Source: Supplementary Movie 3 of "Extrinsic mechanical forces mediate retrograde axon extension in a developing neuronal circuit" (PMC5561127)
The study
The authors film living zebrafish embryos while the olfactory placode, a cluster of sensory neurons next to the brain, takes shape. They track cells, label the cytoskeleton and perturb cells with drugs, mosaic protein expression and laser ablation, to ask how cell movement and axon formation are related.

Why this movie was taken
It illustrates the manual 3D tracking of cells, using one anterior placode cell in an unperturbed ngn1:gfp embryo, from the 12-somite to the 24-somite stage. GFP (green) marks early-born placode neurons and also some brain cells; H2B-RFP (magenta) marks all cell nuclei. Left: confocal image, dorsal view of the head, with the tracked nucleus and its path in cyan. Right: the same cyan track alone on black. At each time point the Z-section containing the tracked nucleus is shown, so the plane can change; section numbers (z) are printed on the first and last frames, sections 2 µm apart. The dashed white line is most likely the brain surface. Frames are 10 min apart; the clock runs from 0 to 680 min. Scale bar length is not known here.

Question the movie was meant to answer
What path does a single placode cell follow in three dimensions while the placode forms?

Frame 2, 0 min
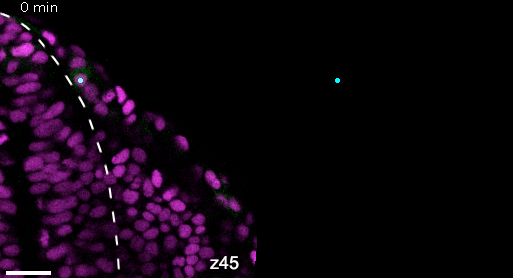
The olfactory placode is a strip of ectoderm beside the forebrain that rounds up into a compact cluster of sensory neurons, whose axons must enter the brain. Work in zebrafish shows that its cells start scattered along the brain's edge and converge, anterior and posterior cells moving toward each other, while early-born neurons form the first axons. A cell body's path therefore bears on wiring: an axon can lengthen because its tip advances, or because its soma moves away from an anchored tip. Following one unperturbed anterior cell gives the baseline route, though it cannot by itself separate active crawling from being carried by neighbours.

At the start, near 12 somites, the tracked cell sits at the anterior flank of the brain, close against its surface, within a thin file of nuclei rather than a rounded cluster. Only faint GFP surrounds its nucleus, consistent with ngn1 reporter expression just beginning, and no axon can be made out. Inside the brain, elongated nuclei lie across the midline axis, as expected of a neuroepithelium. The flatter outermost nuclei are probably skin, and the rounder ones packed farther back, outside the brain, may belong to the eye or mesenchyme. The path has yet to begin.

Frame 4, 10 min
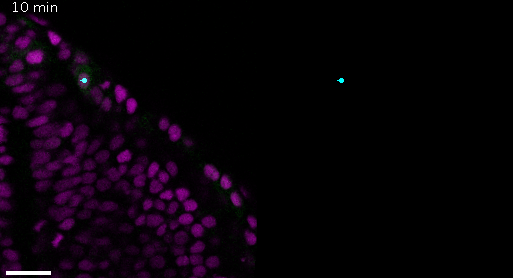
The tracked cell has barely begun its route. Over these 10 minutes its nucleus shifts laterally, away from the brain midline, by roughly a third of its own width, with almost no anterior-posterior displacement. Several neighbours along the flank and some brain nuclei appear offset the same way, so this first step is more likely slight growth or drift of the whole head than crawling by this cell. The displayed section also seems to differ, because many nuclei do not match one to one.

Faint GFP still surrounds the nucleus and an adjacent cell or two, consistent with early neurons already lying side by side in the file. Any gain in brightness is too small to separate from the change of plane. No axon is visible.

Near the brain midline, a compact, bar-shaped nucleus looks like a metaphase plate, fitting neuroepithelial progenitors that divide at the apical surface and so keep adding cells to the brain beside the placode.

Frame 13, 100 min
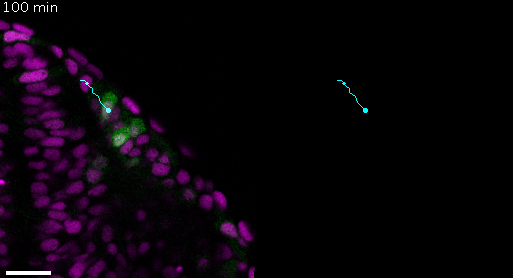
The tracked cell has now set off posteriorly along the brain's flank, angling laterally with it, as expected of an anterior cell converging on the placode centre. It hardly advances until about 40 min, then moves steadily and with little backtracking, ending roughly three nuclear widths from its 10-min position. The direction persists far longer than the first sideways step, so drift alone is an unlikely cause, although the head outline also shifts somewhat. Active migration and being carried by neighbours both remain possible.

GFP brightens in and beside the tracked cell and strongly in a few cells just behind it, suggesting that ngn1-expressing neurons are accumulating reporter, though some may have entered with the changed section. The thin file now looks several cells thick here, an early sign of clustering. A superficial neighbour shows condensed chromosomes at 60–70 min, so division may add cells locally. No axon is resolved. The sparser nuclei farther back probably reflect the new plane.

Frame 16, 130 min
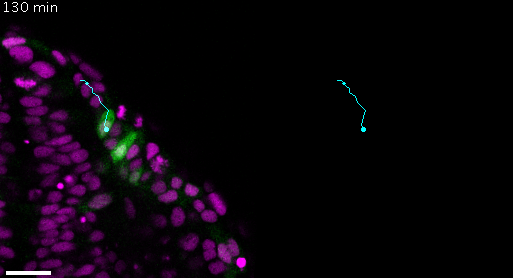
The tracked cell changes course. It had been moving backward and outward along the flank, but now runs almost straight posteriorly, with a slight medial tilt by 120 min that does not continue to 130 min. Its pace is about the same as before, so this looks like a redirection rather than a pause. The strongly GFP-positive neurons behind it also shift posteriorly, but less, and the gap to them narrows. Shared tissue movement probably explains part of the step, with the remainder being convergence toward the forming cluster.

The tracked cell and its neighbour are now clearly elongated: each nucleus sits at the brain-facing, posterior end, with GFP-filled cytoplasm stretching outward toward the skin. This could be a process toward the surface or a trailing cell body; no axon into the brain is resolved.

Just outside, a flat, probably skin, nucleus condenses by 120 min and has split into two chromatin masses by 130 min. That division likely expands the covering ectoderm, not the neuron pool.

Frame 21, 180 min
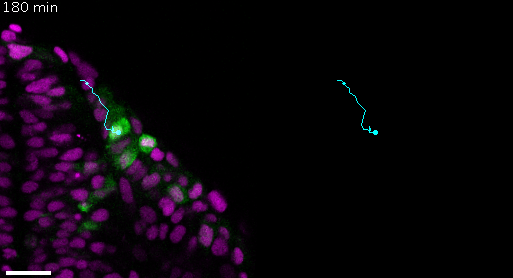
The tracked cell has stopped advancing posteriorly and now shifts outward, away from the brain. Over 50 minutes its nucleus moves laterally by about one width, in short steps with a small forward-and-back wobble at 160–170 min, and gains almost nothing posteriorly. The outermost posterior nuclei barely move, so whole-head drift is an unlikely cause. Convergence may be giving way to lateral displacement, which would lengthen an axon anchored at the brain, but no axon is resolved and the change is still small. Movement in depth would not show in this path.

The cell also becomes more compact, and GFP remains strong in it and its posterior neighbour. A more superficial GFP-positive cell appears, rounded by 180 min; the changing section may have revealed it. Several GFP-positive brain cells also become visible, probably early neurons.

The superficial division noted earlier gives two interphase-like nuclei by 150 min. A second nucleus beside the neurons separates its chromatin at 140 min, so growth continues around the cluster.

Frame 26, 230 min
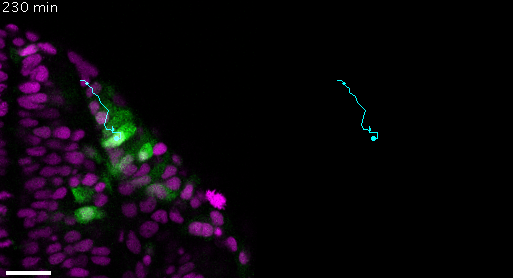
The tracked cell has largely settled, and the outward move seen up to 180 min does not continue. Its nucleus steps about half a width posteriorly by 200 min, then slips slightly back toward the brain by 220 min, ending close to where it was. Local rearrangement as cells pack together is the likelier reading.

The tissue around it is not still. Just across the brain surface, GFP-positive brain cells and neighbouring brain nuclei shift anteriorly by nearly one nuclear width, against the tracked cell's small posterior gain. Some of this may be shared drift or section change, but ngn1-expressing forebrain cells are known to move anteriorly while the placode coalesces (PMC11666240).

The cell elongates again, with its nucleus toward the brain and GFP-rich cytoplasm reaching outward. The superficial GFP-positive neighbour, round until 190 min, takes a similar shape by 210 min, so these neurons may share an inner-to-outer polarity. A GFP-positive nucleus farther back appears to shift toward them, compatible with convergence from behind, though its identity is uncertain. Faint GFP tapers from the cluster's base along the brain surface: possibly an early process, but not traceable to the tracked cell.

A large superficial, probably skin, nucleus farther back condenses into spiky chromosomes by 230 min, entering mitosis.

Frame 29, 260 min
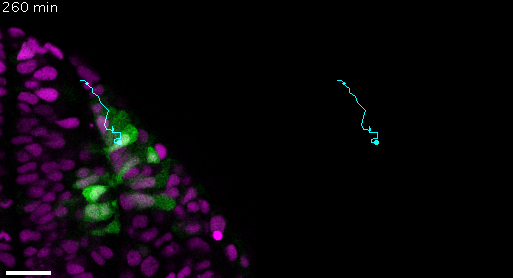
The tracked cell stays close to its place while the cluster organises around it. Its nucleus drifts about a third of a width posteriorly, dips toward the brain until 250 min and steps outward again by 260 min. At 260 min the cell's inner end is drawn out into a narrower taper while the soma bulges outward, which could be the base of an axon or simply crowding. The step is too small to show soma-driven lengthening.

Farther back, a GFP-positive cell that is round at 240 min becomes teardrop-shaped by 250 min, pointing toward the brain, then appears long with a deeper nucleus, so inner-to-outer polarity probably extends along the placode. By 260 min GFP at the cluster's base reaches almost to the GFP-positive brain cells, a plausible site for axon entry, though changing sections could have revealed it.

The mitotic skin cell is still condensed at 240 min, then leaves view, its division unseen. A smooth, dense chromatin sphere nearby persists, probably a dying nucleus.

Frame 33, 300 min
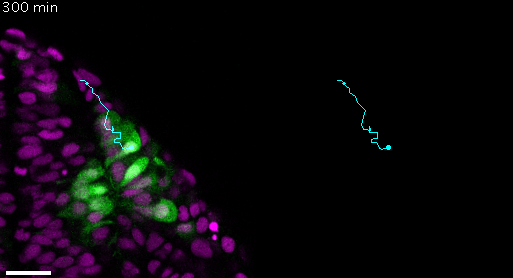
The tracked cell's nucleus moves outward again, this time while the cell's inner end stays near the brain. It drifts posteriorly and laterally until 280 min, slows, then steps laterally by 300 min, for a net shift of about one nuclear width. The outer edge of its GFP-filled cytoplasm moves much less, so the nucleus ends near the skin-facing end, above a thinner, longer taper toward the brain. This is the clearest hint so far that the soma withdraws from a held tip, although nuclear translocation inside the cell would give the same track, and no axon tip is resolved.

A posterior GFP-positive cell also brings its nucleus to the skin-facing end, where it rounds by 300 min. Its apparent inner tail overlaps a separate dim nucleus, so the tail may not be its own. This could be the same polarised behaviour or rounding ahead of a division. A brighter spindle-shaped neuron between them tapers inward, and fine GFP threads appear at the base by 300 min, plausibly early axons converging on an entry site, though the changing section may have revealed them.

The dense chromatin sphere sheds a fragment by 290 min, supporting apoptosis.

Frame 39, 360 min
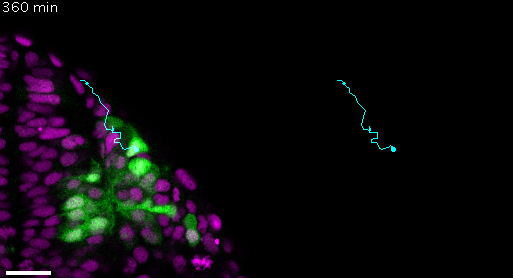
The tracked cell now holds its outer position rather than continuing outward. Its nucleus wobbles slightly and ends only about a third of a width farther out. A narrow inner taper persists to 350 min and is shorter in this section by 360 min, so the suspected soma withdrawal gains little support from this cell.

Farther back, a GFP-positive cell enters mitosis. It is round with clumped, condensed chromatin by 320 min, carries a dense chromatin plate at 330 min, and has a compact oval nucleus by 350 min, as expected of a cell finishing division, although separating daughters are not caught in these sections. A cell that has already switched on the ngn1 reporter can therefore still divide here, so it is probably a neuronal precursor. A thin GFP thread from the brain edge lines up with this soma at 340–350 min. It may be a process kept through mitosis or a neighbour's axon, so its length says nothing about soma retreat. Threads from placode and brain cells now meet at one hub, probably the axon entry site.

Beside the spindle-shaped neuron, which becomes rounder, a GFP-poor cell has mottled chromatin at 340 min and a metaphase-like bar at 350 min, a second sign of proliferation within the placode. A posterior nucleus outside it enters mitosis by 360 min.

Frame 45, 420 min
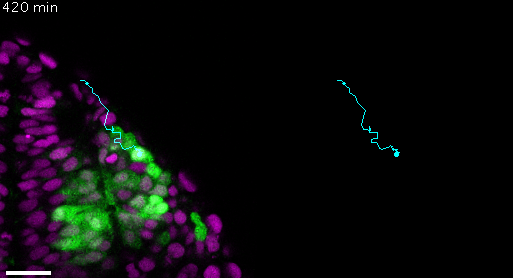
The tracked cell remains parked at the skin-facing edge of the cluster. Its nucleus barely moves until 400 min, then makes a small posterior and outward step, about half a nuclear width overall; anterior brain nuclei also appear to shift posteriorly, so shared movement may explain part of it. The soma becomes more compact and its inner taper is no longer evident, so this interval adds no evidence of soma retreat lengthening an axon, although a process could lie outside the section.

Around it, the strongly GFP-positive somata form an outer row while weaker GFP-positive cells fill the space toward the brain, consistent with a compact placode. Where the GFP-positive precursor divided, two GFP-rich somata lie side by side from 370 min, possibly its daughters, though the changing section may have brought one in. More GFP-rich cells crowd there later, and a taper from this group reaches the hub at 400–410 min. Its absence at 420 min coincides with an obvious plane change, so retraction is not implied.

The posterior mitotic nucleus is still condensed at 370 min; a dense, elongated chromatin mass nearby at 380 min may be its next stage. On the tracked cell's brain-facing side, a GFP-poor nucleus resolves into bright, rod-like chromatin arms at 400 min and a compact dense mass lies there at 420 min, probably another division within the placode.

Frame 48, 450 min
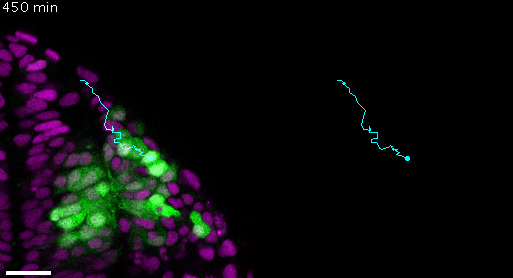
The tracked cell resumes its outward move, shifting about one nuclear width laterally and slightly posteriorly in small, even steps. The head surface directly over it seems to bulge outward with it, whereas the GFP-rich neuron behind it and the skin nucleus beside that neuron move much less, so this is local spreading rather than whole-head drift, and the gap to that neuron narrows. The cell follows the placode's skin-facing edge, so its distance from the axon-entry hub, which lies posterior and medial, grows only a little. With no inner taper visible, soma-driven axon lengthening remains unproven here.

The posterior group of neurons shows the wiring better: its taper toward the hub is visible again by 430 min and forms a clear cone by 450 min, supporting the view that its absence at 420 min was a plane effect. A pointed extension on the skin side of this group could be a dendrite or the edge of another soma lying partly outside the section.

On the tracked cell's brain-facing side, a small, smooth nucleus takes the place of the dense chromatin mass by 430 min and persists, favouring a completed division over death. Faint GFP-positive cells at the anterior end by 450 min may be late-arriving neurons or newly revealed by the section.

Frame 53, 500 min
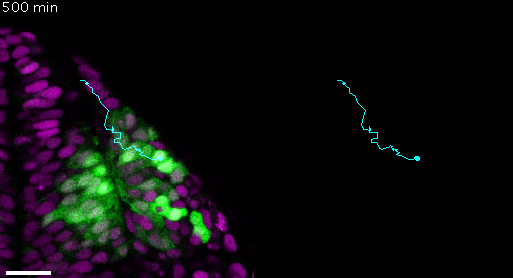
The tracked cell keeps moving outward, now almost purely laterally: its nucleus gains nearly one width away from the brain, pausing around 470 min and with only a brief anterior wobble at 490 min. The GFP-rich neuron behind it moves outward almost as far, and the two stay in contact, so they probably shift together as part of the skin-facing row. The head surface over them also bulges outward, by nearly as much, which suits a cluster swelling or being drawn outward as a unit better than one cell crawling past its neighbours. The GFP threads at the hub stay nearly in place, so these somata are drawing away from the probable axon-entry site rather than drifting with the whole head. That geometry suits lengthening of axons anchored there, but none can be traced to the tracked cell.

In the posterior group, the pointed outer extension is seen to be a rounded soma by 480 min, so it belonged to another cell. Several weakly GFP-positive cells now persist at the anterior end, favouring recruitment or reporter onset over a one-section effect. A small, dense chromatin speck in the brain from 460 min is probably apoptotic debris.

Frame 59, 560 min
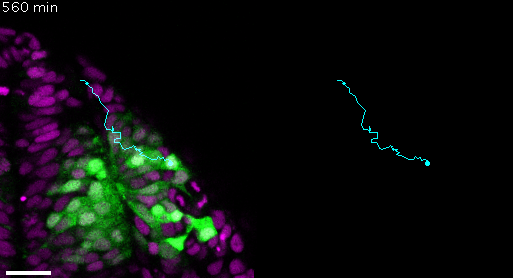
The tracked cell keeps moving outward, but more slowly and with a posterior component. Its nucleus creeps until about 520 min, then shifts further by 560 min, for a net gain of roughly one width. The strongly GFP-positive neuron on its brain-facing side moves outward by a similar amount, and at 510 min this neuron tapers toward the brain edge. The hub stays nearly fixed, so a local chain of somata is probably withdrawing from the axon-entry zone, by crawling, pushing or being pulled. The tracked cell's own axon remains unseen. The GFP-rich neuron behind it thins to a crescent and disappears, probably leaving the section.

Farther back, a superficial GFP-positive cell turns from elongated to angular. By 550 min GFP bridges it to the posterior group, and another pointed cell appears nearby. These may be protrusive migrating cells, though their identity and contact are uncertain.

The tissue just outside the placode is proliferating: one nucleus there shows a metaphase-like plate at 540 min, and another forms a plate at 550 min, replaced by parallel, separated chromatin bars at 560 min, probably its anaphase.

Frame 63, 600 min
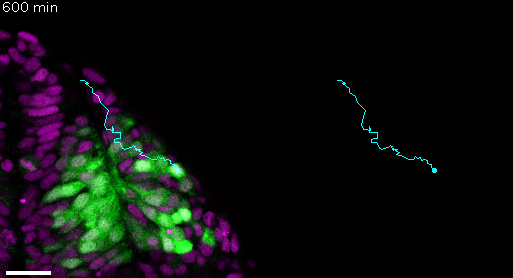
The tracked cell turns from nearly pure lateral movement to a diagonal course, outward and posterior, following the placode's curved skin-facing edge. Its nucleus covers under one width and slows by the end. The GFP-rich neuron on its brain-facing side moves in parallel by nearly as much, whereas the debris speck in the brain barely shifts, so this is not simply whole-head drift. The hub holds its place, favouring further separation of somata from the axon-entry site, though no axon links the tracked cell to it.

The posterior neurons show that link best: at 580–590 min, a straight GFP-rich bundle, probably axons, runs from their somata to the hub.

The pointed cell there becomes compact by 580 min, and the bridge between groups is gone by 570 min, so the protrusive-migration reading weakens. The mitotic figures outside give way to small, round nuclei, probably daughters. From 580 min, a dense chromatin sphere persists among the posterior neurons, suggesting death or engulfed debris.

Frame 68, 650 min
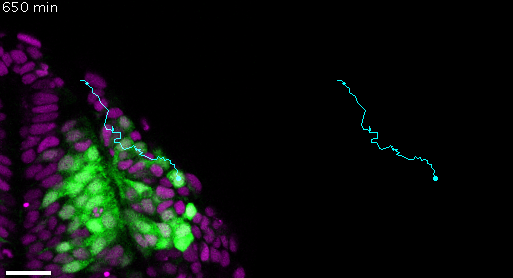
The tracked cell stops moving outward and slides almost straight posteriorly along the placode's skin-facing edge, in small steps until 640 min, then stalls. Its net gain is under one nuclear width. Slight posterior drift of the head may contribute, but the nearest GFP-rich outer neuron behind it creeps forward and outward, so the gap between them narrows. These opposed motions suggest late compaction of the outer row, perhaps through adhesion or pushing, rather than whole-tissue drift. They do little to support further axon lengthening by this soma, which stays compact and has no visible process.

Its former brain-facing GFP-rich neighbour fades from view by 640–650 min, probably leaving the section. Closer to the hub, another neuron tapers inward from 620 min, and by 650 min its cone meets the GFP threads there, a good candidate for an axon base.

Just outside the posterior group, a nucleus forms a metaphase-like bar at 610 min. A cluster of chromatin pieces among GFP-positive brain cells at 650 min could be mitosis or death. The dense sphere among the posterior neurons is lost as the section changes at 620 min, so clearance cannot be inferred; at 640 min a dense chromatin body lies within a GFP-rich posterior cell at a different position, compatible with engulfed debris or a second dying nucleus.

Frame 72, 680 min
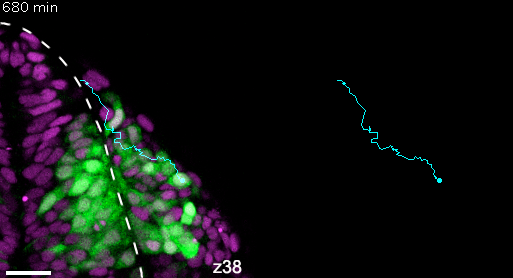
The tracked cell ends its route nearly settled in the placode's skin-facing row. Its nucleus wobbles slightly forward at 660 min, then edges outward and back, gaining only about a third of its width, while the GFP-filled soma widens and points outward, probably fitting itself between neighbours. Overall, the cell first ran posteriorly along the brain, then mostly laterally, finishing about five nuclear widths from the outlined brain surface it began beside. This second leg could lengthen an axon held at the hub, but no axon was traced to this cell, and the flat path hides depth movement.

A GFP-rich cell is again visible on its brain-facing side from 660 min, where the neighbour had faded, so that loss was probably a section effect. The likely axon-base cone fades by 670 min as the section changes, while GFP along the brain edge persists. At the anterior end, a GFP-positive cell enters view at 660 min and by 670 min shows a curved, elongated nucleus and a taper toward the brain, perhaps a late-joining neuron, though the section may have revealed it.

The chromatin pieces in the brain persist as small, round bodies, now favouring apoptosis over mitosis.

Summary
The olfactory placode assembles as neurons converge along the brain's flank and pack into a compact cluster whose axons must enter the brain. The tracked anterior cell starts in a thin file of nuclei against the brain (0 min), hardly advances until 40 min, then runs posteriorly until about 130 min as ngn1-driven GFP rises in and beside it. From 130 to 260 min it wobbles and makes only small net gains while neighbours cluster and GFP-positive brain cells across the surface shift anteriorly. It then moves outward with a posterior component, with a near-halt at 300–400 min and mainly lateral steps at 420–560 min, before sliding posteriorly and settling in the skin-facing row by 680 min. Divisions occur inside the placode meanwhile, including one in a GFP-positive cell at 320–350 min. GFP-rich threads from placode and brain cells meet at a hub on the brain edge by 360 min, and a probable axon bundle reaches it at 580–590 min. The hub stays nearly fixed while somata move outward, a geometry that could lengthen anchored axons, as known for this system (PMC11666240). The tracked cell's own axon was never resolved.

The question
The movie answers this partly: clearly in the plane, poorly in depth. The cell follows a bent route, posteriorly along the brain (10–130 min), through a hesitant turn (130–260 min), then outward and posteriorly to the skin-facing edge (260–680 min). The 0, 180, 360, 500 and 680 min frames show these stages. It begins almost touching the brain surface and ends about five nuclear widths away. The tracked section changes from z45 to z38, a net 14 µm in depth, but the intermediate depths are not shown and whole-embryo drift in depth is uncorrected here. During the outward leg at 420–510 min the head surface over the cell bulges outward nearly as much as the cell does, so it probably moves with its surroundings, but one track cannot separate crawling from being pushed or pulled, nor show that this route is typical.

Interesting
First, GFP-positive brain neurons accumulate opposite the hub between 180 and 500 min. One that can be followed moves anteriorly by about one and a half nuclear widths between 180 and 300 min, while the tracked cell gains about one width posteriorly. Anterior movement of ngn1-positive forebrain cells during coalescence is known (PMC11666240). They might guide or anchor incoming axons, or both populations may simply differentiate on similar schedules. I am confident of the alignment, less of the exact distance because of drift and section changes, and not of its function. Ablating these brain cells before 360 min and imaging membrane-labelled placode axons would test it.

Second, from about 420 min, the brightest GFP-positive somata lie mostly toward the skin, with weaker ones nearer the brain. Older neurons may be displaced outward as later cells fill in behind. My confidence is moderate, because section changes affect apparent brightness. Photoconverting early cells and tracking whole volumes would test whether age predicts position.

Third, cells divide inside the forming placode. A GFP-positive cell shows clumped chromatin at 320 min and a plate at 330 min, a GFP-poor one a metaphase-like bar at 350 min, and another condensed chromatin at 400–420 min. So some cells that have switched on ngn1 are still precursors. Division need not drive the shape change: in the study's companion movie, a placode treated with HUA to block proliferation still rounds up. Lineage tracking would show whether the daughters of the GFP-positive division both become neurons.

